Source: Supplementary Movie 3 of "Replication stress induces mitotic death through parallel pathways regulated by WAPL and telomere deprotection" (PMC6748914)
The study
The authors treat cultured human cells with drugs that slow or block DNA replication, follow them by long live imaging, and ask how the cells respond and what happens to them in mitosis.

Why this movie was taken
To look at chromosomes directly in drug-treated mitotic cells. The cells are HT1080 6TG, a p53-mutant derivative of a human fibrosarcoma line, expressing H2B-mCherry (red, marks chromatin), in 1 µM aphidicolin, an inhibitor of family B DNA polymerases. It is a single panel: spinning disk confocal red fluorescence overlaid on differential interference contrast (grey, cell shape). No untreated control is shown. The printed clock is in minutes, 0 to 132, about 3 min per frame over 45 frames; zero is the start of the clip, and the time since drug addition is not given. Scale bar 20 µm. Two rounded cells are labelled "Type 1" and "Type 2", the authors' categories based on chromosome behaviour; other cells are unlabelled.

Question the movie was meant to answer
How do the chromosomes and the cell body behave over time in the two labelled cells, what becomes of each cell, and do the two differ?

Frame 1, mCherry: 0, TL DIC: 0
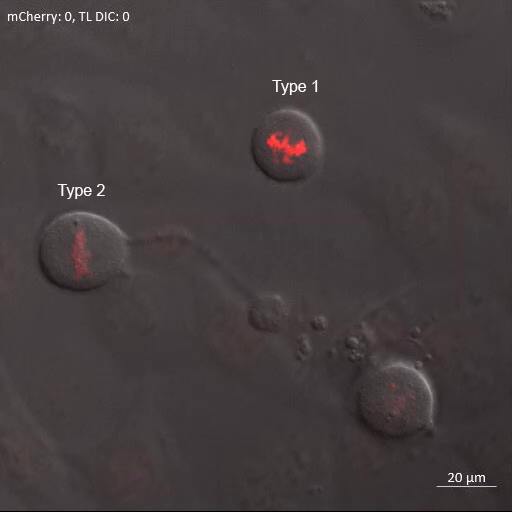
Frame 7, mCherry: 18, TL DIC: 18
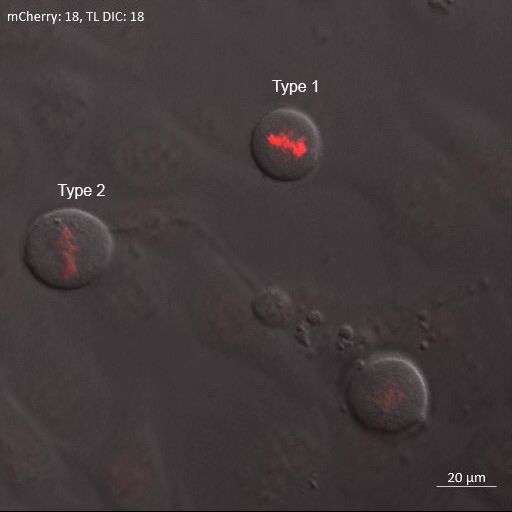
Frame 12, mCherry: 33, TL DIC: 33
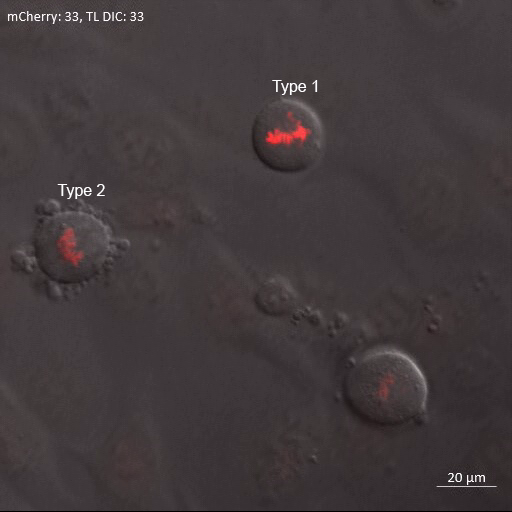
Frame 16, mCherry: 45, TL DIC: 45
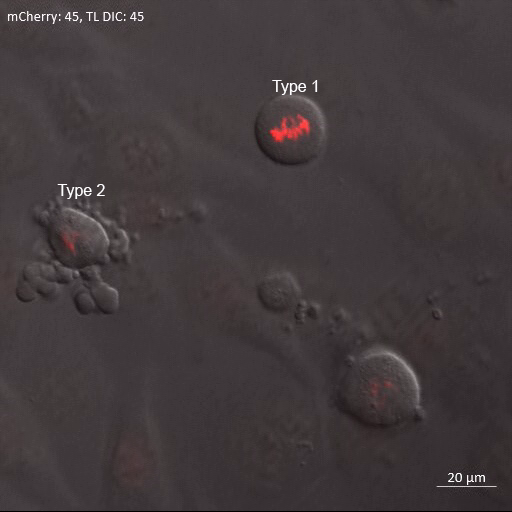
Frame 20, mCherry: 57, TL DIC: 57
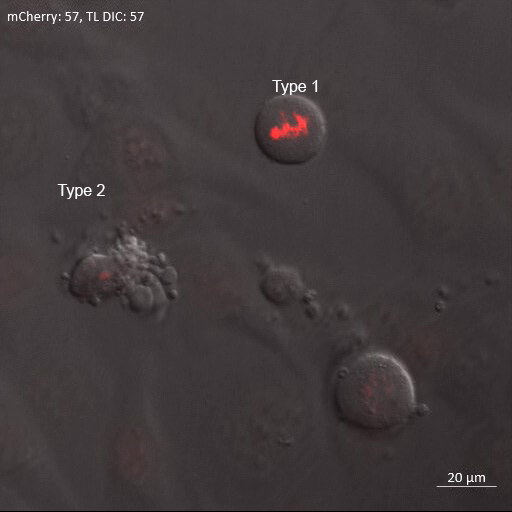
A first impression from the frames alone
Plate bends and thickens as the cortex roughens, with no scattering first. Seen: a plate-like band persists to 27 min. At 30 it is bent and thicker while the margin is slightly rough. At 33 blebs ring the cell and the chromatin is a dense clump, smooth and oval by 39. No chromosomes spread across the cell first, unlike the Type 1 cell. Inference: death here starts without loss of the plate, so cohesion failure is not a required step, and the chromatin and cortical changes share one upstream event, probably caspase activation. Time already spent in mitosis is unknown, so this cell may simply have died earlier on the same path.

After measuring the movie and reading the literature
Chromosomes clump without scattering as cell blebs
In one drug-treated dividing cell the lined-up chromosomes never visibly scatter but shorten and clump just as the cell surface starts to bleb, which is how the authors themselves define their "Type 2" death.

What cannot be tested comes first: these movies carry no marker for caspases, spindle or sister cohesion, show one optical section, and begin after the labelled cells entered mitosis. Cause is untested; what follows is what one cell did.

Aphidicolin-treated cells that arrest in mitosis can die in two visibly different ways. The first reader noticed that the cell labelled Type 2 dies from a plate that never came apart, and the pixels agree. For 27 minutes the chromosomes form a band 17-19 um long and about 5 um wide. A single threshold rule finds no loose piece in 14 of 14 frames; in the Type 1 cell the same rule puts a third of the signal outside the main mass at 81 minutes. At 30 minutes small bumps appear on the margin and the lower end is hooked, but neither the fitted bend nor the width clearly leaves its earlier range. At 33 minutes there is no doubt: blebs ring the cell and the band is 13 um long and 7 um wide. By 39 minutes it is a smooth oval and the body has shrunk. Both changes start in one frame, so no order can be given. In the Type 1 cell scattering leads deformation by 9-12 minutes.

One cell in Movie 4, lacking BAX and BAK, repeats the sequence after about 3.3 hours in mitosis, at an inferred 6 minutes per frame. It is not a perfect copy: a speck holding about 1% of the signal sits apart from the plate, and the plate bends before blebs are clear. Still, it weakens "probably caspase activation" through the usual mitochondrial route, without excluding caspases started another way. Chromatin compaction alone is no caspase assay.

The source paper already owns the main point. It defines Type 2 as collapse "without chromosome dispersion", citing this movie, shows and counts it in Fig. 3d, e, and reports that WAPL depletion removes Type 1 but not Type 2. Untreated H2B cells show neither death. It links Type 2, less directly, to telomere deprotection. Death without scattering was also noted in arrested cells in 2011.

The short-arrest rival stays open. I found no durations split by type, and deaths remaining after WAPL depletion look skewed to short arrests by eye. Against it, the paper's two examples die at similar times, and Type 2 did not rise when Type 1 vanished. The observation is real, the inference about cohesion is published, and the caspase step is unsupported. What is left is a timing detail from single cells.

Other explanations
1. Same path, earlier death (short-arrest tail). For: time in mitosis is unknown in Movie 3; WAPL depletion also shortens arrest; deaths that remain after WAPL depletion in aphidicolin appear, by eye in Supplementary Fig. 6c, to include more short arrests than the controls. Against: the paper's single Type 2 example is collapsed at 4:18, close to Type 1 dispersion at 3:54-4:12; abolishing Type 1 did not raise Type 2. Durations split by type were not found; pooled deaths span about 0.5-10 h. The needed test (death time by type) cannot be run. About 30%.

2. Scattering hidden outside the section. For: the clip behaves as a single section, since the red total is not conserved. Against: no loose object in 14 of 14 frames at 25% of peak, while Type 1 chromosomes spread over the whole cell face. About 7%. The z-stack test cannot be run.

3. Mechanical packing by the shrinking body. For: both shrink at once. Against: plate length falls 43% against 19% for radius, and the clump becomes smooth and brighter. Contributor about 35%; sole cause about 10%.

4. Focus or display artefact. Against: DIC outline in focus at 30-39 min, no saturation, no brightening elsewhere, no repeated frames. Under 3%.

5. Phototoxic death. Against: Supplementary Fig. 6g plots no Type 1 and no Type 2 deaths in untreated H2B-mCherry cells. Under 3% as sole cause; light plus drug is not excluded.

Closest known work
PMC6748914 (source, opened): nearest. Same observation, same inference, with population counts. Left over: frame-by-frame timing of cortex against plate, from one cell per condition.

PMC3149067 (opened in part): nearest outside the source. Metaphase-arrested human cells scatter, then die or exit; with separase plus Wapl depleted, cells that did not scatter either died or persisted with a visible plate. Differs: no replication drug, and scattered cells lived for 8-25 h.

PMC5732777 (opened in part): PARP inhibitors and other replication poisons cause scattering or plate-formation failure, then death. Differs: collapse of an intact plate not described in the passages read.

PMC9359995 (opened in part): in interphase neurons chromatin compaction precedes caspase-3 and survives its inhibition, so compaction is not a caspase assay.

PMC4882748 (title and abstract opening read in search; opened search gave no match): caspase-dependent telomere damage response in mitotic arrest in non-apoptotic cells; does not settle plate collapse.

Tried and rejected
Boundary jitter as a roughness index: debris and the retraction fibre dominate it (4.3 px at 0 min, 2.0 at 30, 3.2 at 33), so it does not confirm the rough margin at 30 min, which rests on sight.
Parabola fit for bend: no increase at 30 min, against the reader's wording.
Red total as DNA amount: rejected; it rises 2.7-fold in one section.
Movie 4 intensity after collapse: partly saturated, used for shape only. DIC is poorly focused there.
Second dying Movie 4 cell (frames 53-65): layout too unclear to type.
Unlabelled lower cell in Movie 3: never a sharp plate, becomes a ring of clumps as it blebs; not a repeat.

